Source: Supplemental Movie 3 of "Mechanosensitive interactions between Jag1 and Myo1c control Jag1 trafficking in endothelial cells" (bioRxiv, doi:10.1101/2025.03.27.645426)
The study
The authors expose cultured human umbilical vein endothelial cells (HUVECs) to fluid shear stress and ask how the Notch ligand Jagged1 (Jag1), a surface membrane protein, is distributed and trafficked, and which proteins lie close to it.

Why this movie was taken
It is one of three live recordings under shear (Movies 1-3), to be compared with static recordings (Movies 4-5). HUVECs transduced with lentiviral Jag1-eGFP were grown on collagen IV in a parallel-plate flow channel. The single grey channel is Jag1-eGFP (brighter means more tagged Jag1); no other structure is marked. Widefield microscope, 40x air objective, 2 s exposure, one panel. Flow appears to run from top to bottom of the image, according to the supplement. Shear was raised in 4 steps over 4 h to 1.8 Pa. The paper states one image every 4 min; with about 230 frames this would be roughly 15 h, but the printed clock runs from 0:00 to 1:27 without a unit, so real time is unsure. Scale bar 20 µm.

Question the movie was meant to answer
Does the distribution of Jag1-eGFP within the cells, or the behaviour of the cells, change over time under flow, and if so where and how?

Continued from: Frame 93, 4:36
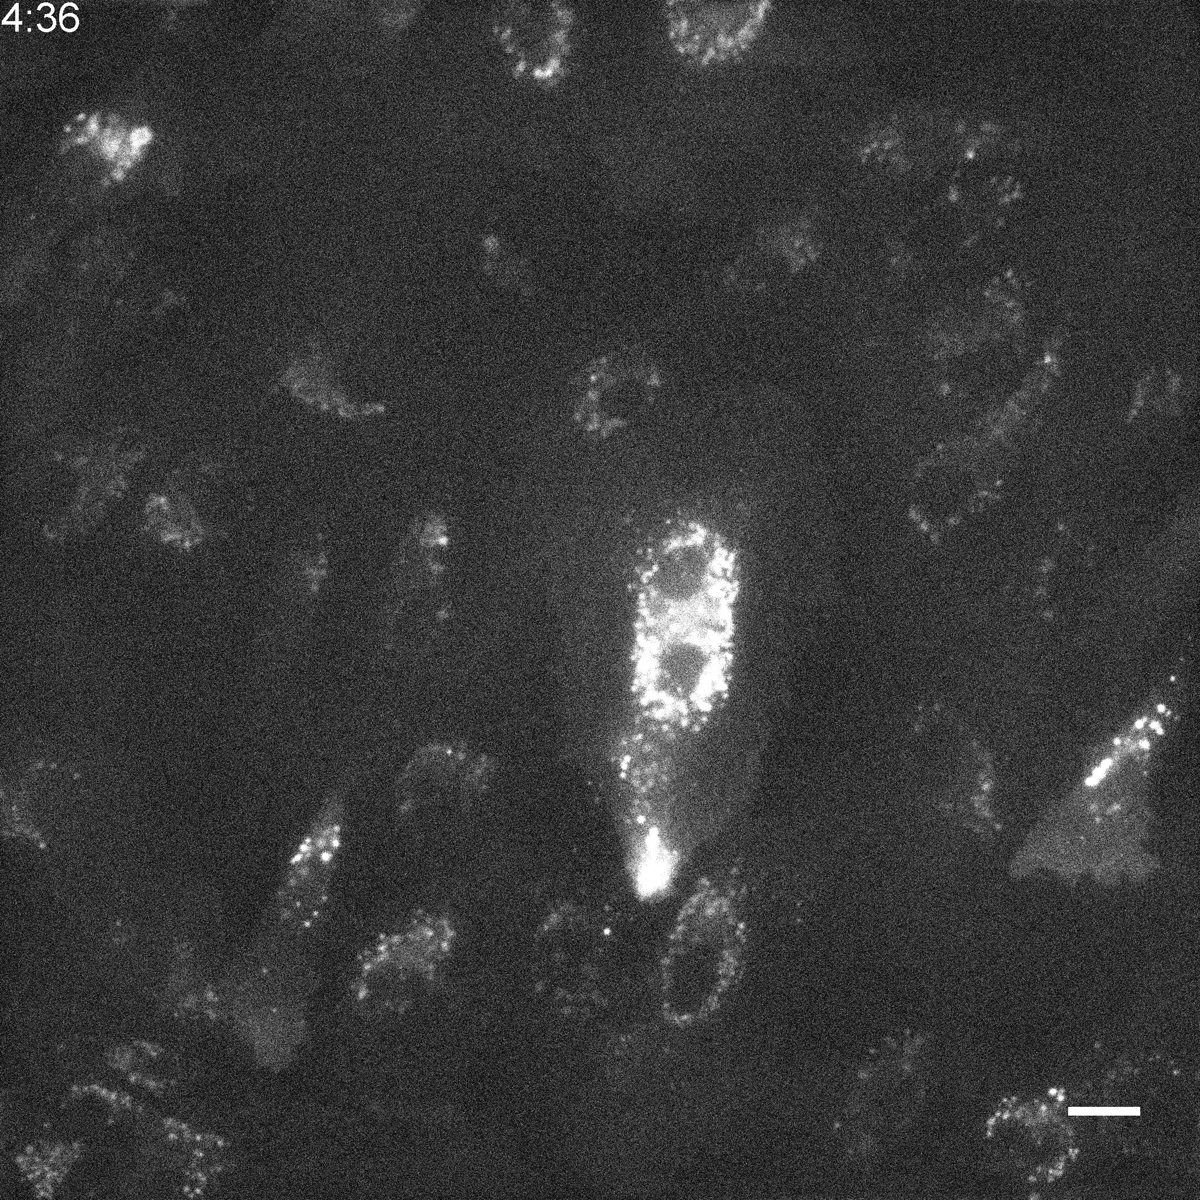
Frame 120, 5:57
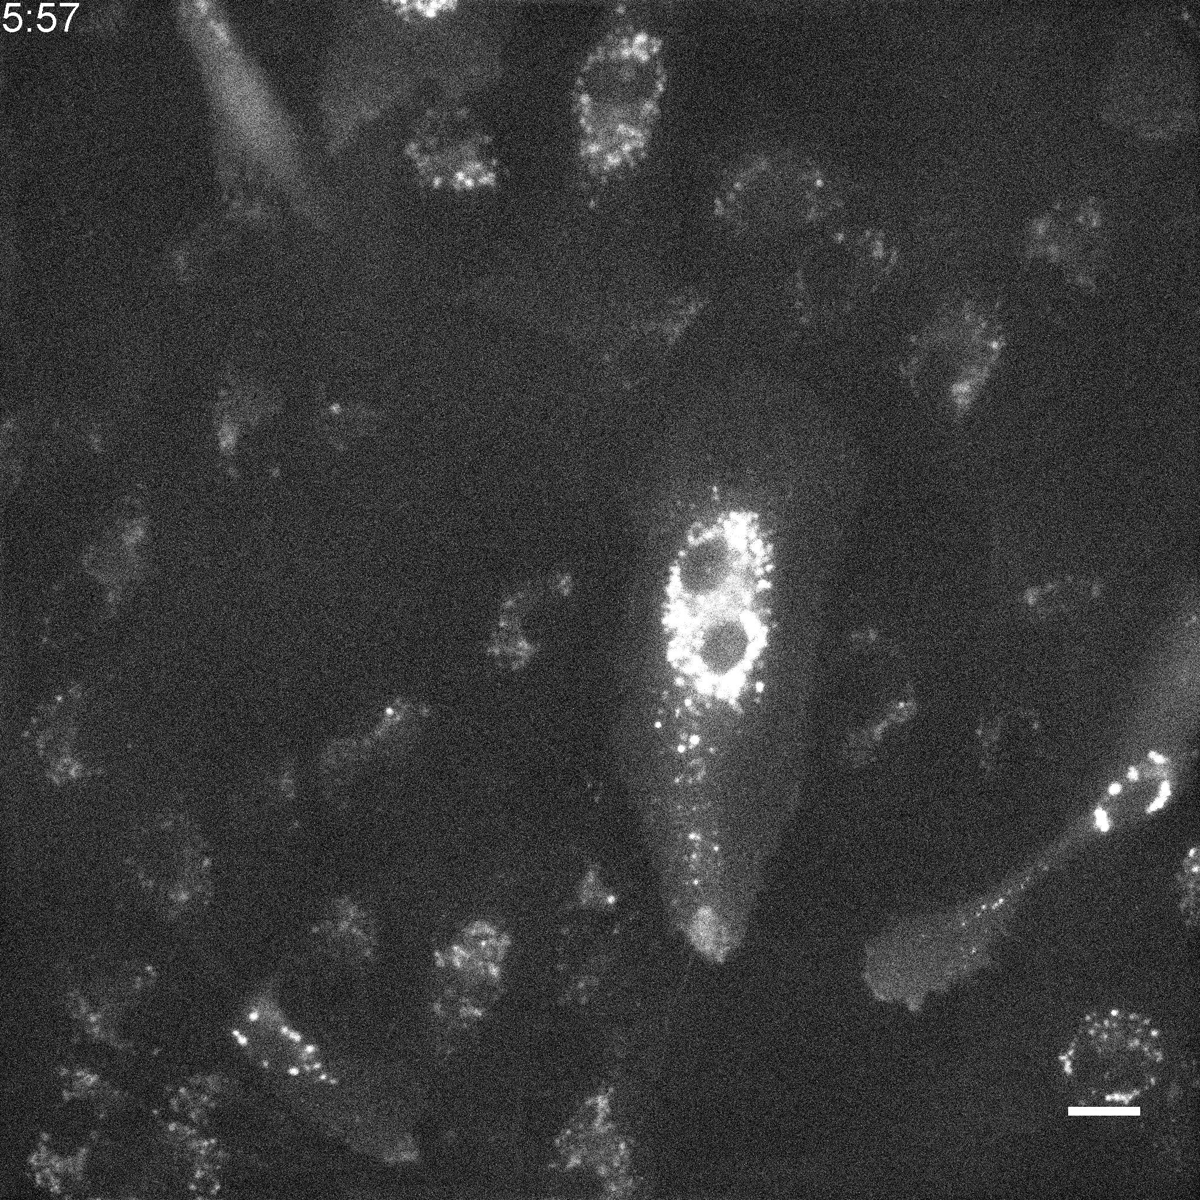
The central endothelial cell re-spreads its tail and stretches along the flow instead of continuing upstream. The blunt downstream end pushes out about 18 µm by about 5:20, then holds, while the nuclei shift mainly sideways and faint upstream sheet remains. Dim neighbours stream downstream past it, some by about 60 µm. The Jag1 bulb fades as the tail unfolds, fitting compaction, but the end brightens again around 5:24-5:45 and stays well above the upstream sheet, so this downstream accumulation outlives the bulb. Larger vesicles move in toward the nuclei. Behind them, a file of fine puncta drifts inward from the end by about 2 µm per frame on average, with some moving outward. Ligand internalised at the downstream end and carried inward on microtubules would explain this.

The right cell sends its front about 55 µm obliquely downstream, but its vesicles follow only about 15 µm, leaving a thin neck beaded with Jag1. The left cell's vesicles travel about 50 µm downstream while its front veers across the flow. In both, the large vesicles now ring a dark oval, so their rear position probably reflects a rear nucleus, and both broad fronts remain without a strong Jag1 cap.

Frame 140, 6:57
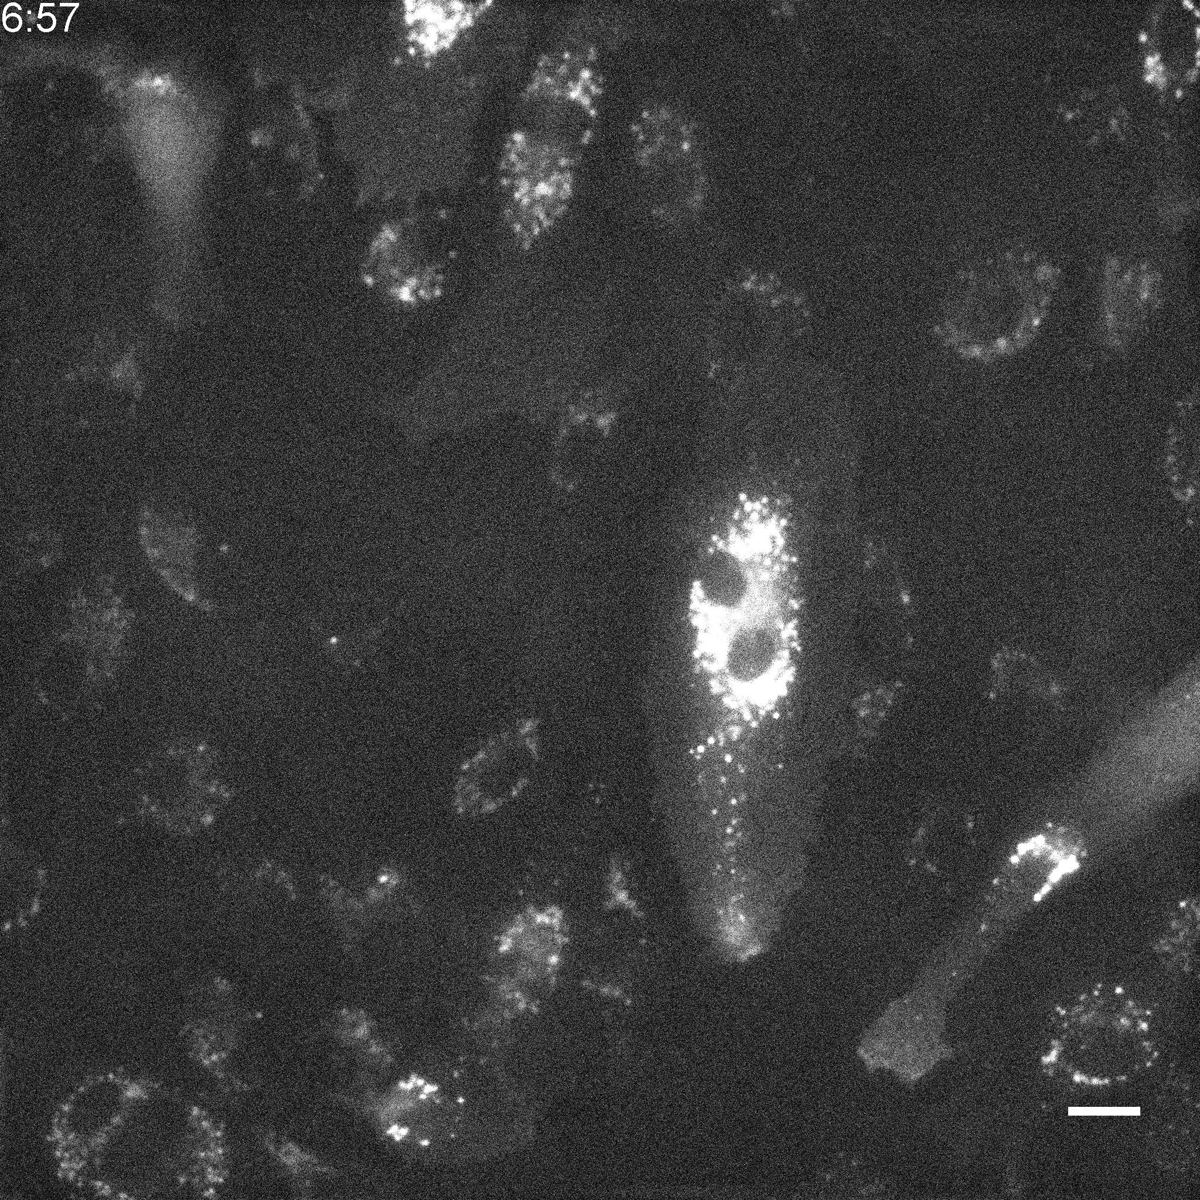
The central endothelial cell holds a flow-elongated shape with Jag1 concentrated at its downstream end. Both ends stay put and its paired nuclei move mainly sideways, about 8 µm, while a neighbour beside it travels about 40 µm downstream, so elongation and migration are separable here. Jag1 at the end pulses: a bright cluster set several micrometres behind the edge breaks up around 6:24-6:40, and another forms by 6:57. The end's width hardly changes, so front shape alone does not explain the pulses; dorsal ruffling or repeated build-up and uptake of ligand could. The file of fine puncta between end and nuclei persists and keeps a net inward drift, which fits ongoing endocytic traffic, probably along microtubules.

The right cell first narrows and advances its front, which then mostly holds while its vesicles catch up by about 29 µm and the neck thickens. Its vesicle ring becomes an arch on the nucleus's probable rear side. The left cell carries its vesicles, also at the rear, about 43 µm, mostly across the flow. Rear placement therefore seems to follow each cell's own polarity rather than flow. One dim neighbour even drifts obliquely upstream, so the directional bias remains incomplete.

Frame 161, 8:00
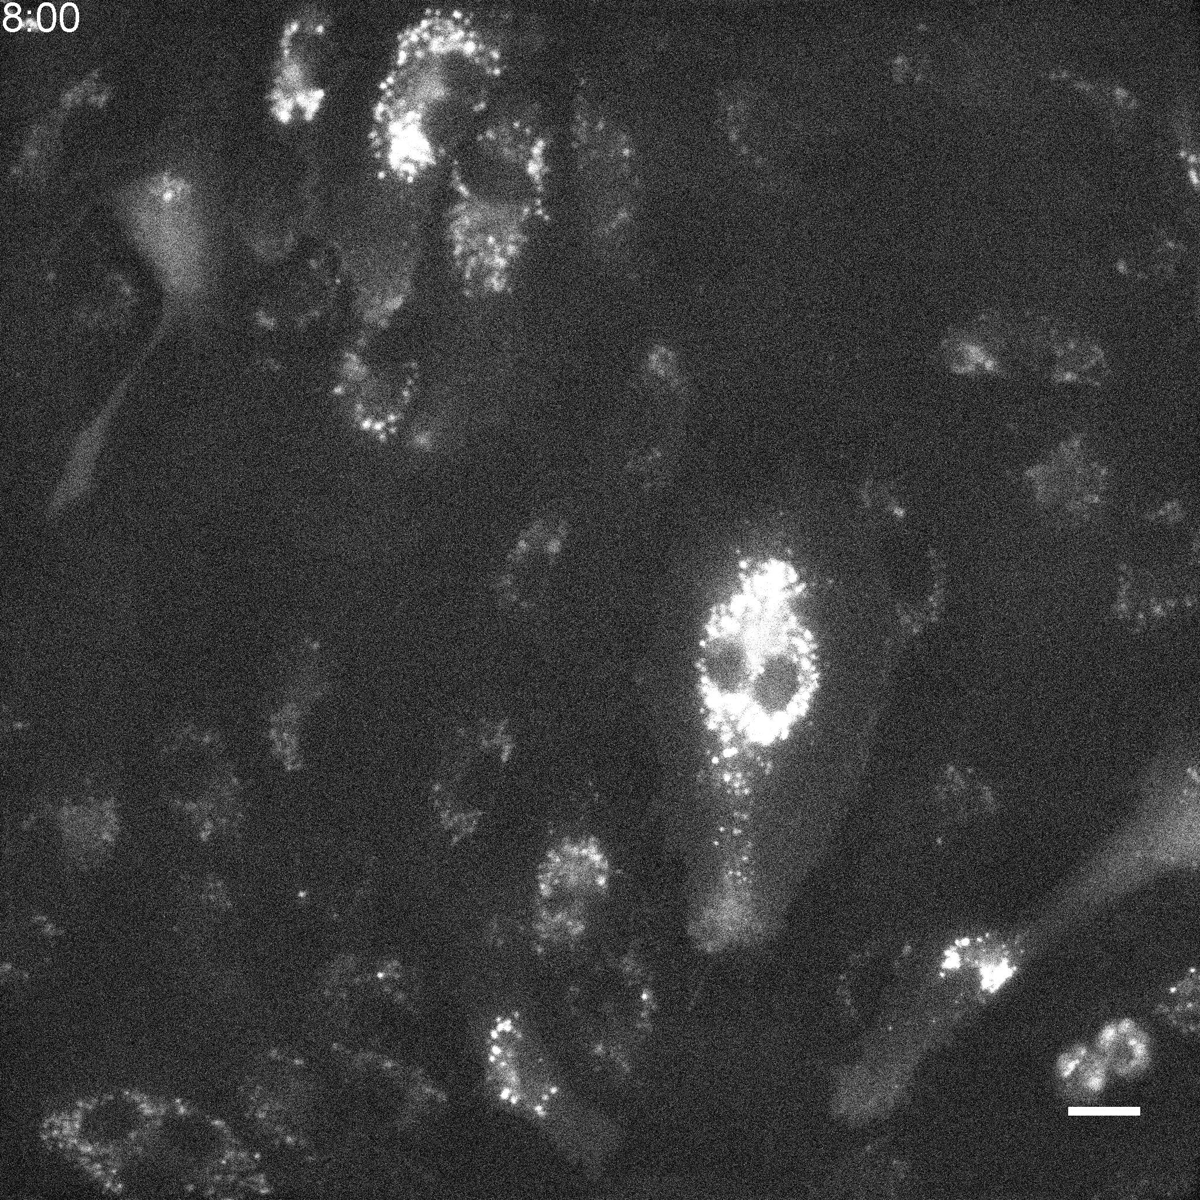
A neighbouring endothelial cell divides under flow: its spread vesicle ring contracts over about 7:06-7:48, and two touching spheres replace it by 8:00. Both carry Jag1 vesicles, so division probably shares the endosomal pool. That pace suits mammalian mitosis and supports reading the clock as hours:minutes.

The central cell repositions its contents without advancing its downstream end. Its upstream nucleus moves about 24 µm downstream and the other about 8 µm, leaving them side by side while the vesicle mass shortens, perhaps through cytoskeletal forces on nuclei. The puncta file persists.

The right cell advances its front about 18 µm while its vesicles gain about 34 µm, thickening its neck. An upper-left cell forks, then keeps one slender branch reaching about 65 µm obliquely downstream, without a strong Jag1 tip. The left cell continues across the flow with vesicles behind.

However, two top cells move downstream with their densest vesicles ahead of or beside the nucleus, so my rear-placement rule was too general.

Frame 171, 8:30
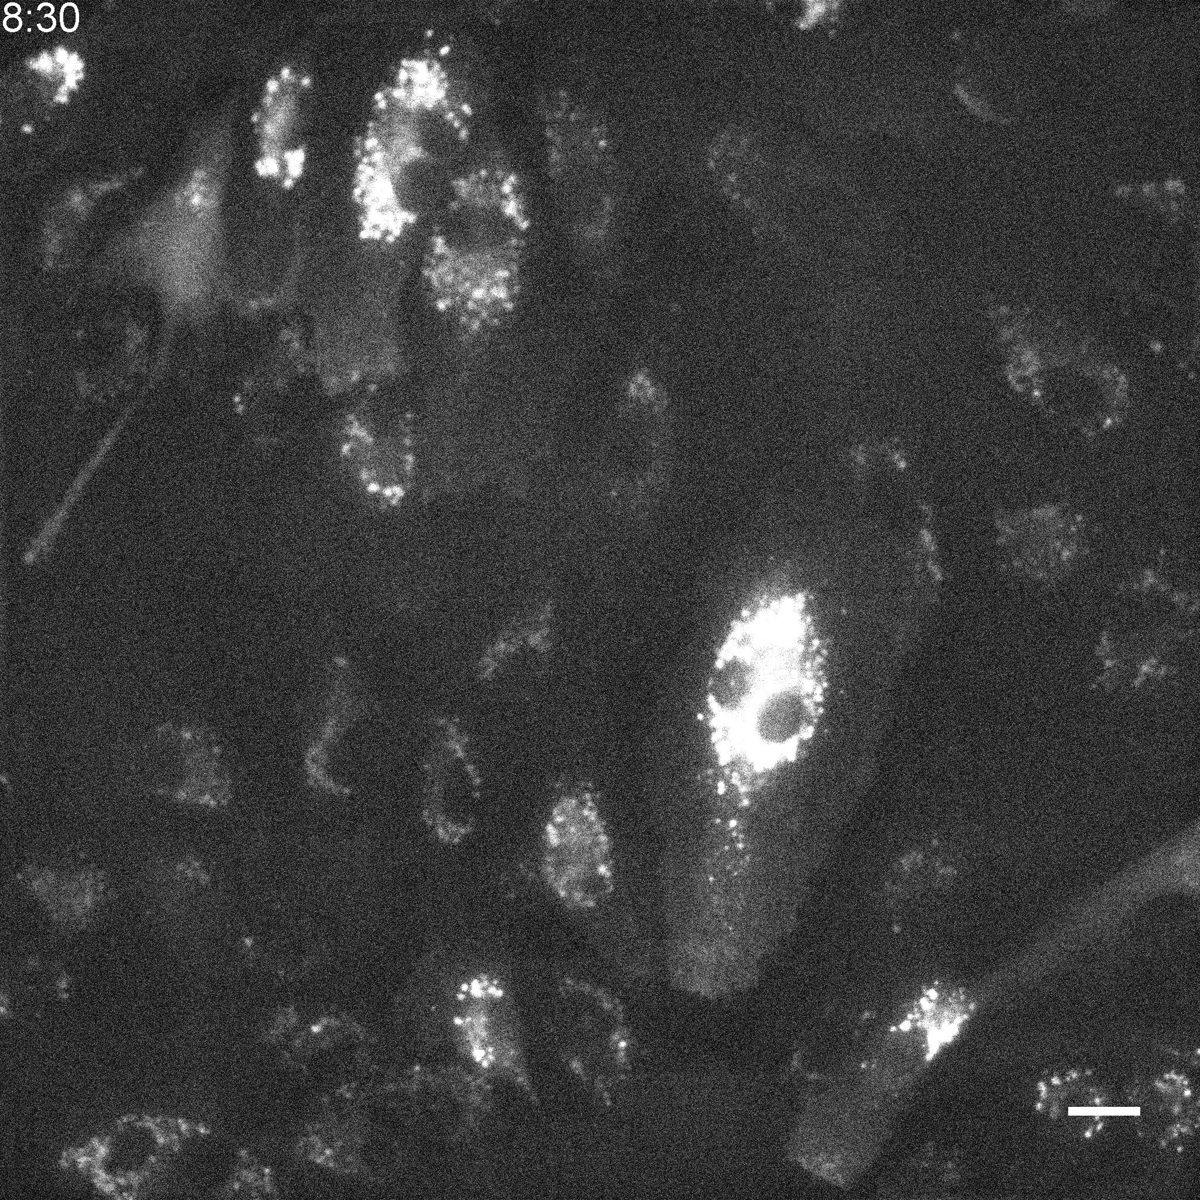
The central endothelial cell starts to migrate downstream as its long-lived Jag1 accumulation there disperses. After little movement until about 8:05, its Jag1-bright end spreads slightly into a blunt front. The front gains about 12 µm and both nuclei follow by 7-10 µm, while the upstream sheet draws in. Jag1 at the end falls to about half, although the end widens by only a few micrometres, so unfolding can explain only part of this; release toward the nuclei or recycling over the sheet are possible. The puncta file behind it persists, consistent with continuing traffic.

The newborn sisters re-flatten: by 8:15 they lose their spherical form, and by 8:30 vesicles surround dark nuclei again, with the pair probably about 28 µm apart.

The brightest top cell advances its front and vesicles together, about 20 µm downstream. The formerly slender left cell, which had gone downstream and then across the flow, now does the opposite: its downstream lobe thins to a spike and withdraws while its vesicles move about 12-15 µm obliquely upstream. Cells under one shear field still choose different fronts, so local adhesion, neighbours or internal polarity probably modify the flow cue.

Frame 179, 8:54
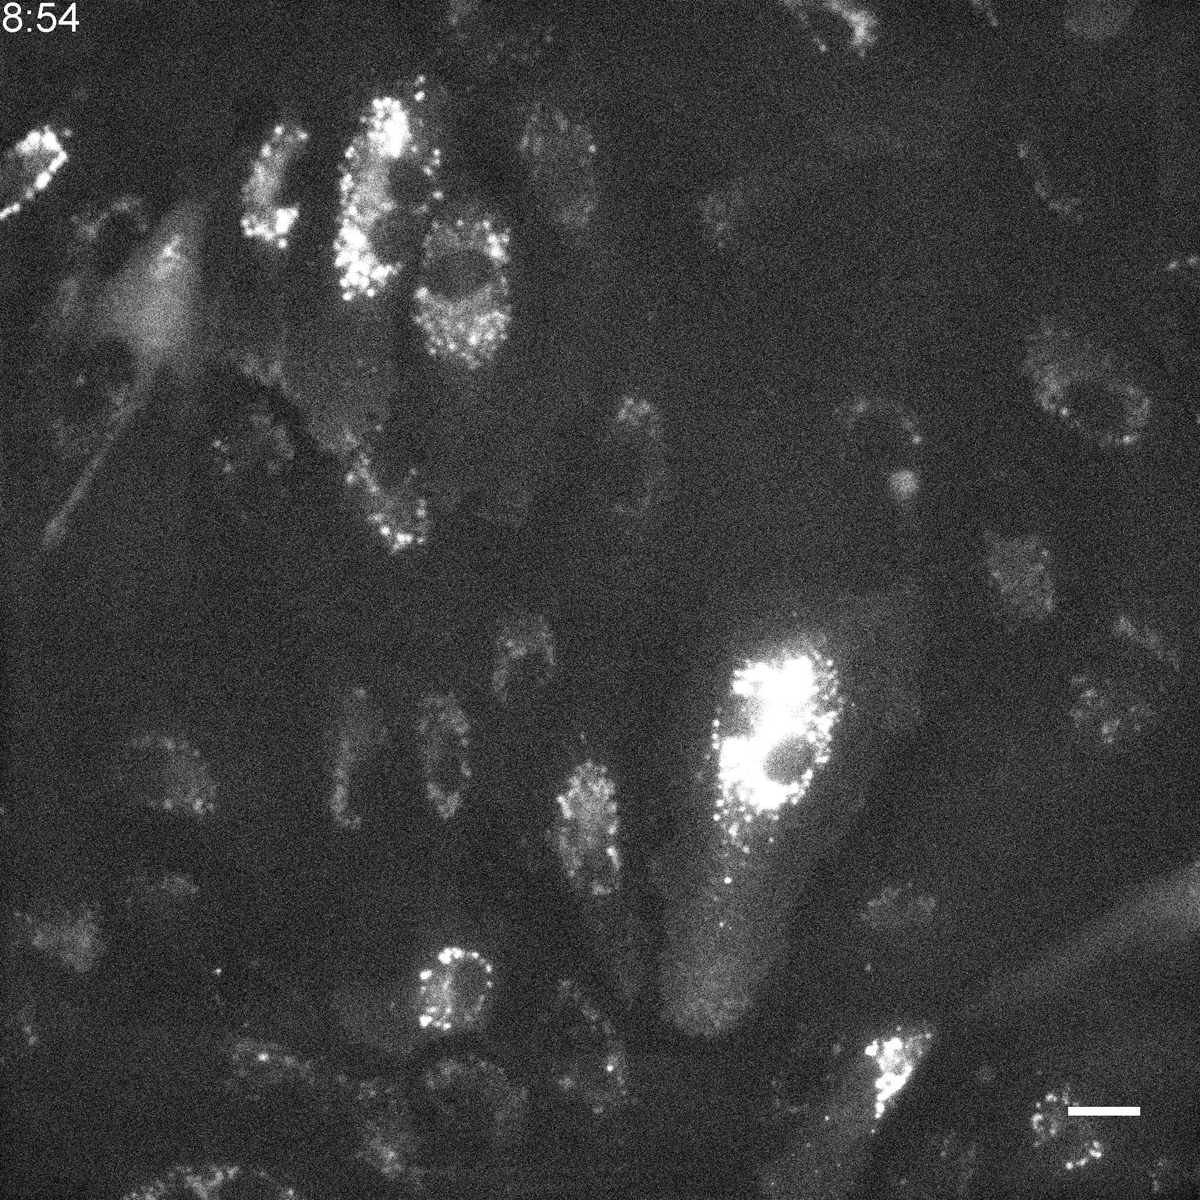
The central endothelial cell now migrates downstream as a whole rather than merely extending: its blunt front and the clearer nucleus each advance about 11-12 µm. The upstream edge of its vesicle mass moves somewhat further, about 13-17 µm, so the contents shorten, perhaps as rear contraction catches up. The Jag1 puncta file persists but looks sparser. The front narrows slightly again yet stays dim, so the loss of the Jag1 accent does not depend on a broad front and accompanies migration instead.

The brightest top cell carries its vesicles about 15 µm downstream. Its neighbour follows with vesicles densest ahead of its nucleus, again against a universal rear position. The forked upper-left cell moves its body about 14 µm downstream while its long branch draws back about 7 µm.

The smaller lower cell keeps opposing flow: its downstream spike is gone and its vesicles, now ringing the nucleus, shift about 10 µm obliquely upstream. Upstream-right of the central cell, another cell also opposes flow: an arc of vesicles around its nucleus shifts upstream while a trailing line of puncta shortens into a rounded Jag1 body, as expected if its rear is drawing in.

